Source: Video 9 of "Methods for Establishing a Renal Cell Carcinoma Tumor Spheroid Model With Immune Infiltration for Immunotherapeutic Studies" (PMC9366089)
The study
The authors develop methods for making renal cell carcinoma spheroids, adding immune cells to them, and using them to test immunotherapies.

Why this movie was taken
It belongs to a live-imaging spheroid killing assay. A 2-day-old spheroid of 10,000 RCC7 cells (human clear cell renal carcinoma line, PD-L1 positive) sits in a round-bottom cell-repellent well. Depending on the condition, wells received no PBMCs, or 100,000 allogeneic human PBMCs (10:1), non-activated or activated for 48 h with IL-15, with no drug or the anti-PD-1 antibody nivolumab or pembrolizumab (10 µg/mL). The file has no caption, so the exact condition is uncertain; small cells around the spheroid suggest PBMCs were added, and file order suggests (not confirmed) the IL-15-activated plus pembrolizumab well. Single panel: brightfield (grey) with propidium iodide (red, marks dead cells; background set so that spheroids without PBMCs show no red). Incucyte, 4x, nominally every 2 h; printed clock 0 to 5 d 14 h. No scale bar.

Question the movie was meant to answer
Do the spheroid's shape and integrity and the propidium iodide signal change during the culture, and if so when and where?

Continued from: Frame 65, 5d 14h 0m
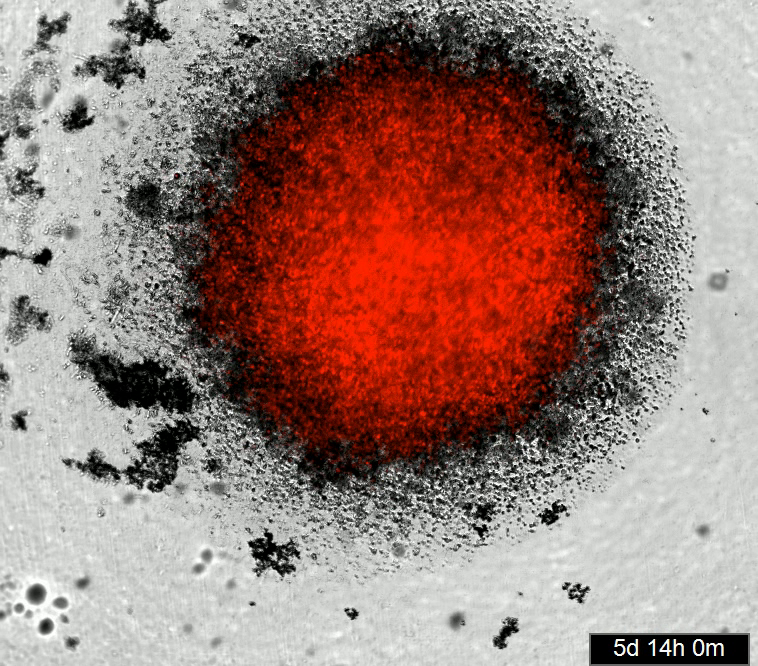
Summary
About 10,000 RCC7 cells, held together by their own adhesion, form a tissue that PBMCs can probably attack from its surface, by contact and granule release. At 0 h propidium iodide marks only a few rim patches. The PBMCs settle into a collar within 2 h. Membrane rupture spreads along one flank by 6 h, across the middle by 8 h and over nearly the whole visible tumour by 16 h. In other work, NK cells raise propidium iodide in sensitive tumour spheroids within a few hours (PMC12520373), so this speed suggests NK cells or primed T cells, although the killer cells are not identified. Two companion wells with PBMCs are still almost unmarked at 16 h and accumulate dead cells only over days, so merely having PBMCs present does not produce this pace.

The tissue does not fall apart. From about 18 h, PBMC clumps dock and its smooth margin becomes knobbly. From about 10 to 12 h the mass broadens steadily, without a clear pause, and by 5d 14h both the stained area and the whole dark mass are about 1.7 times as wide as at 16 h. Slumping corpses and PBMCs that have joined the mass, some of them dying, are the likeliest contributors. Growth of surviving tumour cells is less likely, because three companion spheroids without visible PBMCs contract or hold their size. The collar stays almost free of propidium iodide, so most of its cells probably keep intact membranes.

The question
Yes, both change, but on different schedules. Propidium iodide rises first: rim patches at 0 h, a crescent on one flank at 6 h, the middle at 8 h and the opposite flank by 12–16 h. Shape changes more slowly: the outline becomes rounder and slightly smaller by 8 h, then widens to the end, and the margin is smooth at 20 h but knobbly by 1d 6h. Integrity is partly lost at most: the edge roughens and the mass spreads, but no large fragment separates.

The movie answers when and where clearly for the visible tissue. It answers only partly how much tumour died, because the core is opaque, bright signal saturates and dead PBMCs look the same. The companion wells without visible PBMCs stay almost unmarked for the whole culture, which supports PBMCs as the cause of death, although the display background was set to make such wells dark. Without treatment labels, the effect of IL-15 or a PD-1 antibody cannot be judged.

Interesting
1. Death spreads from one flank, beginning near the patches present at 0 h. Damaged cells may seed further death or attract lymphocytes, or PBMCs may simply reach that side better. Two slower companion wells with PBMCs also start at the rim, one of them mainly on one side, without comparable early patches, so such patches are not required. The pattern is clear, its cause is not. Test: imaging every few minutes with labelled PBMCs and a caspase reporter, with perforin blocked or with local damage made beforehand.

2. The stained mass covers roughly three times its 16 h area by the end, yet stays joined, while spheroids without visible PBMCs do not expand. This could be flattening, accumulation of docked and dying PBMCs, or less probably regrowth of surviving tumour cells. The widening is certain, its source is not. Test: three-dimensional imaging with separately labelled tumour cells and PBMCs, a proliferation marker, and regrowth of dissociated cells.

3. Outlying PBMC sheets condense into dark, ragged, mostly unmarked clumps between 2d 14h and 5d 14h. These may be activated lymphocytes adhering through LFA-1, as activated T cells do inside tumours (PMC6143661), perhaps dividing, or ageing cells packing together. I am fairly confident of the compaction and unsure of the cell state. Test: LFA-1 blockade, dye-dilution flow cytometry, and wells of PBMCs without a spheroid.

